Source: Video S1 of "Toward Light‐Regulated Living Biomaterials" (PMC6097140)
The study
The authors build a surface coated with living, endotoxin-free E. coli (ClearColi BL21(DE3)) stuck to poly-D-lysine, and test whether light-induced gene expression in the bacteria can regulate how mammalian cells interact with the surface. The inducer is PA-IPTG, which needs UV light (360 nm) to become active. The strain here, E. coli+, carries two genes under the same induction: mRGD-eCPX, an integrin-binding miniprotein designed for display on the outer membrane, and TagRFP, a reporter of induction.

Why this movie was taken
It is the live recording of the light-activated surface with mouse embryonic fibroblasts (MEF-vincGFP) seeded on the bacterial layer in medium containing PA-IPTG. The substrate was irradiated in situ at one corner to spare the fibroblasts. Single panel, phase contrast (grey) merged with red fluorescence (TagRFP); the fibroblasts' vinculin-GFP is not shown. Clock in hh:mm, 00:00 to 03:12, with 00:00 being 1 h after light activation; 49 frames, so about 4 min apart. Scale bar 25 µm.

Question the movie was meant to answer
After light activation, does red fluorescence change in the bacteria, and how do the fibroblasts and the bacteria around them behave over time?

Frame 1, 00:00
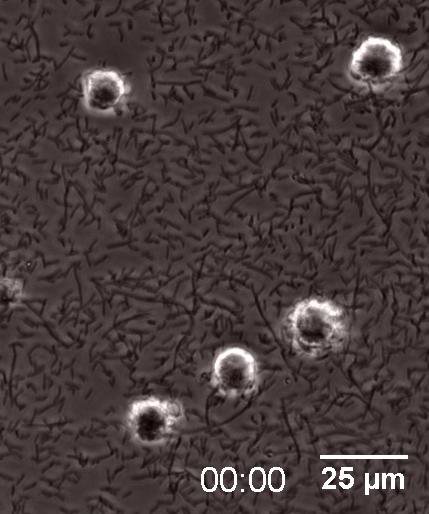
The fibroblasts have settled on a living bacterial carpet but have not yet spread, and the bacteria show no clear sign of induced protein. One hour after activation, five fibroblasts and a sixth at the field edge are still rounded, about 12–15 µm across and phase-bright because they stand tall. Several have knobbly rims, which could be blebs or early protrusions probing the surface.

Beneath them, ClearColi form a dense but incomplete layer, held to the polycationic poly-D-lysine by their negatively charged envelopes. Most are short rods; some are filaments over 20 µm long, which have grown without dividing, possibly under stress.

UV uncages PA-IPTG, and the freed IPTG relieves LacI repression. In BL21(DE3) this typically switches on T7 RNA polymerase, which here would drive both mRGD-eCPX and TagRFP. Displayed mRGD should engage fibroblast integrins, allowing adhesions to form and actin to push the cell edge outward.

The bacteria appear only as dark phase objects against a faint, even tint, so TagRFP is below clear detection. That does not rule out induction, since the protein must accumulate and its chromophore mature, and TagRFP reports mRGD display only indirectly. The movie tests whether the reporter rises and whether the fibroblasts then spread or disturb the bacteria.

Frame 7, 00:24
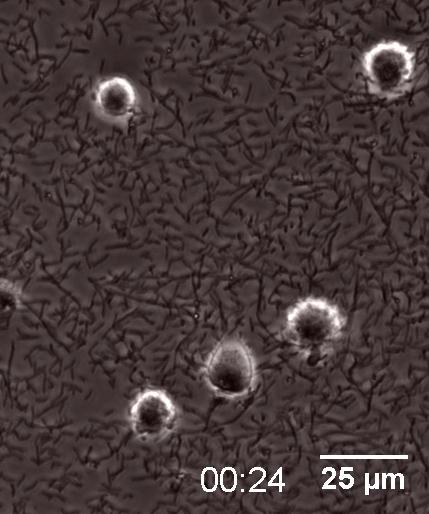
One fibroblast has started to spread, while the others are still probing a surface they hold only weakly. From about 00:08 the middle cell of the lower three loses much of its bright halo and enlarges steadily into a teardrop, from roughly 12–14 to 14–17 µm, so it is flattening, mostly on one side. Probably its integrins have found enough ligand for actin to push that edge outward; mRGD is one candidate, but serum proteins or exposed poly-D-lysine could also support this.

Its neighbours put out and withdraw rounded lobes within minutes, which fits blebbing. The two upper cells shift a few micrometres while the bacteria around them stay put, so the cells themselves moved.

Most of the carpet remains anchored, but a long bacterial filament beside the right cell of the lower three leaves its original path, and dark material gathers at that cell's edge, suggesting local pulling. TagRFP shows no clear rise, so spreading cannot yet be tied to induction.

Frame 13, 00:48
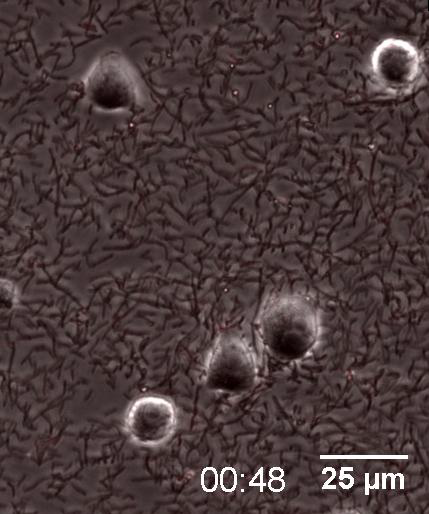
The bacteria are now making detectable TagRFP: faint signal appears on a few rods beside the middle fibroblast by about 00:36 and on many rods across the carpet by 00:48, with no side of the field ahead of the other. It is still weak and uneven from rod to rod, as expected early in induction when cells differ in expression and chromophores are still maturing.

The bacteria are also growing. Most rods keep their places, but many lengthen without visibly dividing, one from roughly 3 to 9 µm since 00:00, and the gaps between them narrow. Some filaments swing, so they are anchored along only part of their length.

Two more fibroblasts begin spreading. The right cell of the lower three stops blebbing by 00:36, moves about 7 µm toward its neighbour, then loses its halo and widens to roughly 16–19 µm. The upper left cell shifts back and forth by several micrometres, then flattens into a teardrop after 00:40. The remaining two stay round, but their rims have smoothed, so quieting of the cortex accompanies spreading without being enough for it.

mRGD may mature before TagRFP and help here, but the middle cell began spreading before any visible signal, and without an uninduced control the timing shows only coincidence.

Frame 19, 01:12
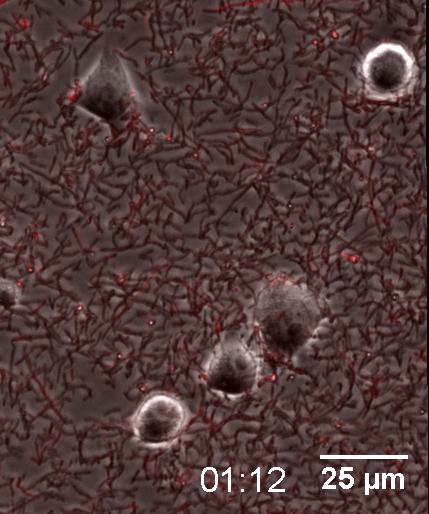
TagRFP keeps climbing gradually and by 01:12 marks rods across the field, including those far from any fibroblast, so contact with a fibroblast is not needed. It rises about equally on both sides, with no front crossing the carpet, so the bacteria appear to have been induced together. Cells still differ in brightness, probably in expression level and chromophore maturation. The carpet is also denser, with rods covering about half the surface compared with a third at 00:00, as the bacteria elongate into the gaps.

The upper left fibroblast has moved from flattening to pulling. Between 00:56 and 01:12 its smooth teardrop becomes an angular, pointed shape, as expected when actomyosin tension draws the edge in between a few anchored corners. TagRFP-bright bacteria gather at its left corner and lower edge. The right cell of the lower three also thins, reaching about 18 by 20 µm, with internal structure now visible, while rods collect at its upper rim and bundle between it and the middle cell. These clumps suggest that fibroblasts drag loosely held bacteria inward; their brightness may come partly from stacking rather than stronger expression.

The middle cell makes little progress, and two others remain round despite the brighter carpet around them, so induction alone does not set when a fibroblast spreads.

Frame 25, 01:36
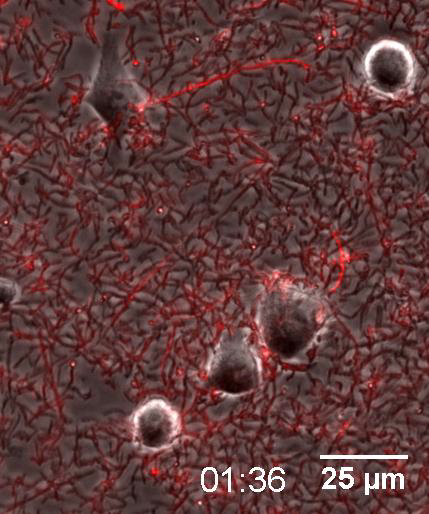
The bacteria keep accumulating TagRFP, and the rise reaches rods far from any fibroblast, so it reflects continuing synthesis and chromophore maturation rather than only stacking. An exceptionally bright filament, about 50 µm long, appears beside the upper left fibroblast at 01:16, blurred at first and then sharp. It was too long to have grown in four minutes, so it probably settled from the medium or swung down from a loose attachment, having elongated without dividing.

That fibroblast is polarising: its kite shape draws out into a spindle, with a long upper process and a fainter lower one. The filament's near end stays at its flank, shifting several micrometres and straightening, so the cell probably holds and pulls it, though drift could contribute.

The right cell of the lower three widens little, but bright bacteria build up along its upper and right edges and in the gap beside the middle cell, consistent with continued gathering. The lower left cell becomes knobbly again, while the upper right stays round, still out of step with the brightening carpet.

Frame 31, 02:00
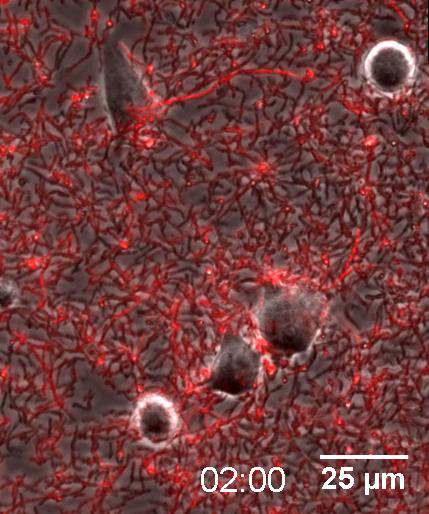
The fibroblasts are now visibly remodelling the carpet as well as adhering to it. The upper left cell gives up its left corner by about 01:48, and that flank draws in roughly 5–6 µm, leaving bright bacteria where the corner had been. Probably that adhesion released under actomyosin tension, making the cell a slimmer spindle. TagRFP-bright rods pack against its lower right flank, where the long filament stays attached but bends, so it is not under steady tension.

The middle cell, long stalled, changes from teardrop to angular, with a corner drawn out toward its lower left neighbour and bacteria clustered there. The right cell gathers a thicker bacterial rim above and between the two cells. A shorter filament beside it swings and straightens toward its edge, while a barer patch opens nearby, supporting local pulling.

TagRFP keeps rising across the carpet, so synthesis or maturation continues. The two round cells still do not spread, although bacteria now line the lower left one's upper rim.

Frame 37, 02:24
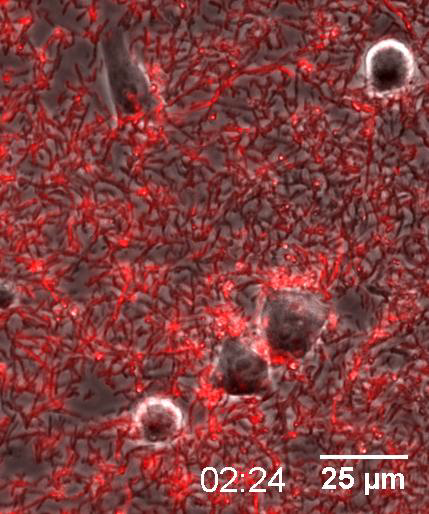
The fibroblasts are now gathering bacteria into discrete clumps, thinning the carpet nearby. From about 02:12 a TagRFP-bright cluster builds between the middle cell's apex and the right cell's left flank; others grow at the middle cell's lower left corner and under the right cell. A barer patch widens beside the right cell while gaps far from the fibroblasts keep filling with growing bacteria, so this is local removal. Not every gap is: the bare ground left of the upper spindle was sparse from the start and does not widen now. Redistribution thus adds to the continuing rise in TagRFP across the field. Retrograde actin flow coupled to integrins could haul bacteria inward, though this movie cannot show whether mRGD is the link.

The middle cell extends what looks like a thin, lamella-like sheet at its lower right around 02:16 and withdraws it by 02:24, probably because new adhesions failed to hold. Both it and the right cell have become more angular and show internal structure, consistent with thinning.

The spindle's long filament kinks and blurs, perhaps partly losing its anchorage. The two round cells show faint skirts and uneven halos, possibly early spreading.

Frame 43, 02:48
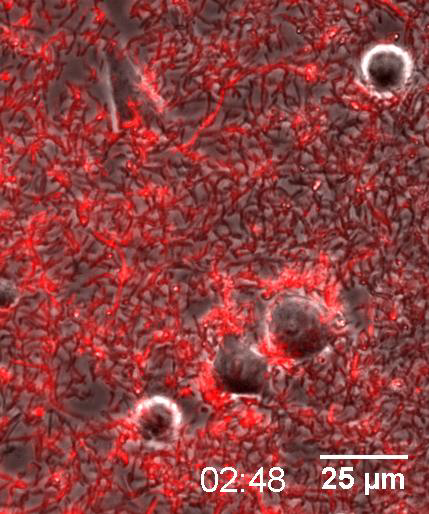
The fibroblasts are still pulling on the carpet, but their own spreading has stalled or partly reversed. The right cell of the lower three keeps its angular outline until about 02:32, then draws in its corners and is nearly round by 02:48, with its gathered bacteria left as a rim above and beside it. Probably some adhesions gave way under actomyosin tension, perhaps because loosely held bacteria make a poor anchor. The middle cell also blunts its apex, while TagRFP-bright rods pack along its left flank and below it. A bare patch opens between it and the lower left cell.

The upper left spindle's body fades almost to the level of the bare surface while its edges stay in place, perhaps through further thinning. Its long filament swings away by 02:28, so that contact has apparently released. The freed end then keeps flexing by several micrometres, as expected of a filament held mainly toward its far end.

The two round cells still have not spread. TagRFP climbs by about a fifth over the carpet, but unevenly: by more than a quarter below the spindle and only about a tenth between the two right-hand fibroblasts, where rods are equally dense. Some bacteria are therefore accumulating reporter more slowly than others, for reasons the movie does not show.

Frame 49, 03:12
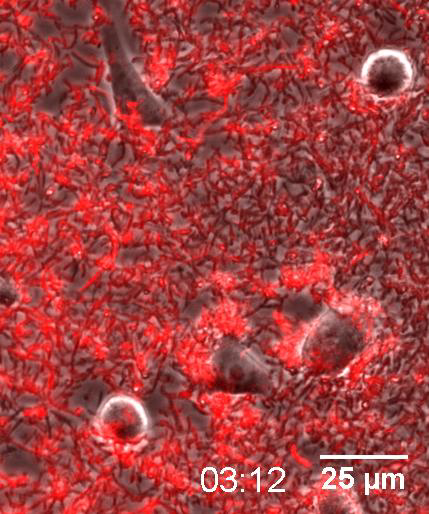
The fibroblasts have become mobile and are carrying bacteria with them, rather than settling into stable spreading. From about 02:52 the right cell of the lower three moves roughly 12 µm away from its neighbour, elongating on the way. It leaves a bare patch at its former site and a TagRFP-bright clump at its rear flank, as expected if its adhesions outlast the bacteria's hold on poly-D-lysine.

The upper left spindle extends again: between 02:52 and 03:00 it pushes a broad foot some 6 µm outward from its lower right corner and still holds it at 03:12, while bacteria along that flank bunch into a dense clump. The middle cell regains a triangular shape by 03:04, with faint ridges near its right edge, possibly actin bundles under tension.

The lower left cell shifts about 11 µm after 02:56 without spreading, so movement here does not require flattening. It moves onto TagRFP-bright bacteria along its outer flank, and TagRFP appears inside its outline as it does. Another fibroblast comes into view at the field edge below the lower three, its rim still phase-bright.

TagRFP still rises across the carpet and stays strongest below the spindle, though the last 4-min jump looks like an imaging step. Induction is clear, but the uneven fibroblast responses cannot establish that mRGD causes them.

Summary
Fibroblasts sit on a carpet of living ClearColi held by poly-D-lysine. UV-freed IPTG should switch on mRGD-eCPX, a candidate integrin ligand, together with TagRFP. At 00:00 the fibroblasts are rounded and TagRFP is below clear detection. It is first detectable at about 00:36–00:48, marks rods across the field by 01:12 without a travelling front, and keeps rising to the end as protein accumulates and chromophores mature. The bacteria also grow: rods lengthen into filaments, and their cover rises from about a third of the surface to more than half.

One fibroblast begins flattening at about 00:08, before visible TagRFP, and two more by 00:48. The upper left cell polarises into a spindle by 01:36–02:00 and pushes out a new foot at 02:52–03:00. From about 01:12 the spreading cells gather bacteria along their edges, probably by actomyosin traction, forming clumps and local bare patches by 02:24. Spreading is unstable: the right cell of the lower three rounds by 02:48, then moves about 12 µm away, leaving bare ground and a clump at its rear flank. Two fibroblasts never spread, although the lower left one shifts position late.

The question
The movie answers the descriptive question clearly. Bacterial TagRFP rises from no clear signal (00:00) to faint (00:48), widespread (01:36) and strong (02:24, 03:08). It rises on individual rods far from fibroblasts, so neither stacking nor bacterial growth alone can explain it. Three of the five fully visible fibroblasts change shape, pull on the carpet and collect bacteria, while two stay round (compare 00:48, 02:24 and 03:12).

It only partly supports the wider idea that light controls adhesion. No dark or TagRFP-only control is shown, mRGD display and vinculin are not visible, and one cell spreads before detectable signal. TagRFP also rises while individual fibroblasts stall, round up or never spread; fibroblast populations can be very uneven in how fast they spread on ordinary substrates too [PMC6310885].

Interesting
1. Fibroblasts clear bacteria from poly-D-lysine, so the bacterium–substrate bond may be the weak link that limits stable spreading. In a different living interface, weak adhesion of Lactococcus to glass was too little for long-term cell culture, and a more adhesive polymer was needed [PMC4763179]. I am confident of the gathering, less so of the cause. Compare mRGD-negative bacteria, covalently anchored bacteria and blebbistatin-treated fibroblasts, with traction measurements.

2. TagRFP is equal on both sides of the field at 01:12, but by 03:08 rods below the upper left spindle are about 1.7 times brighter than rods between the two right-hand fibroblasts, at similar rod density. Fixed uneven illumination would have shown from the start, and IPTG should even out across about 120 µm within minutes, so neither is an easy explanation. Local growth, oxygen, bleaching, focus or layering could be. I am confident of the divergence, not of its cause. Measure TagRFP and elongation rate per bacterium in flat-field-corrected stacks, with uniform IPTG as control.

3. TagRFP lies within the outline of the still-round lower left fibroblast at 03:12. It brightens there after 02:56, just as the cell moves onto bright bacteria, so bacteria beneath it are the simplest reading; bacteria stuck to its surface or internalised remain possible. I am confident of the overlap, not of uptake. Confocal sections with a membrane dye, inside/outside antibody staining and cytochalasin D would distinguish these.

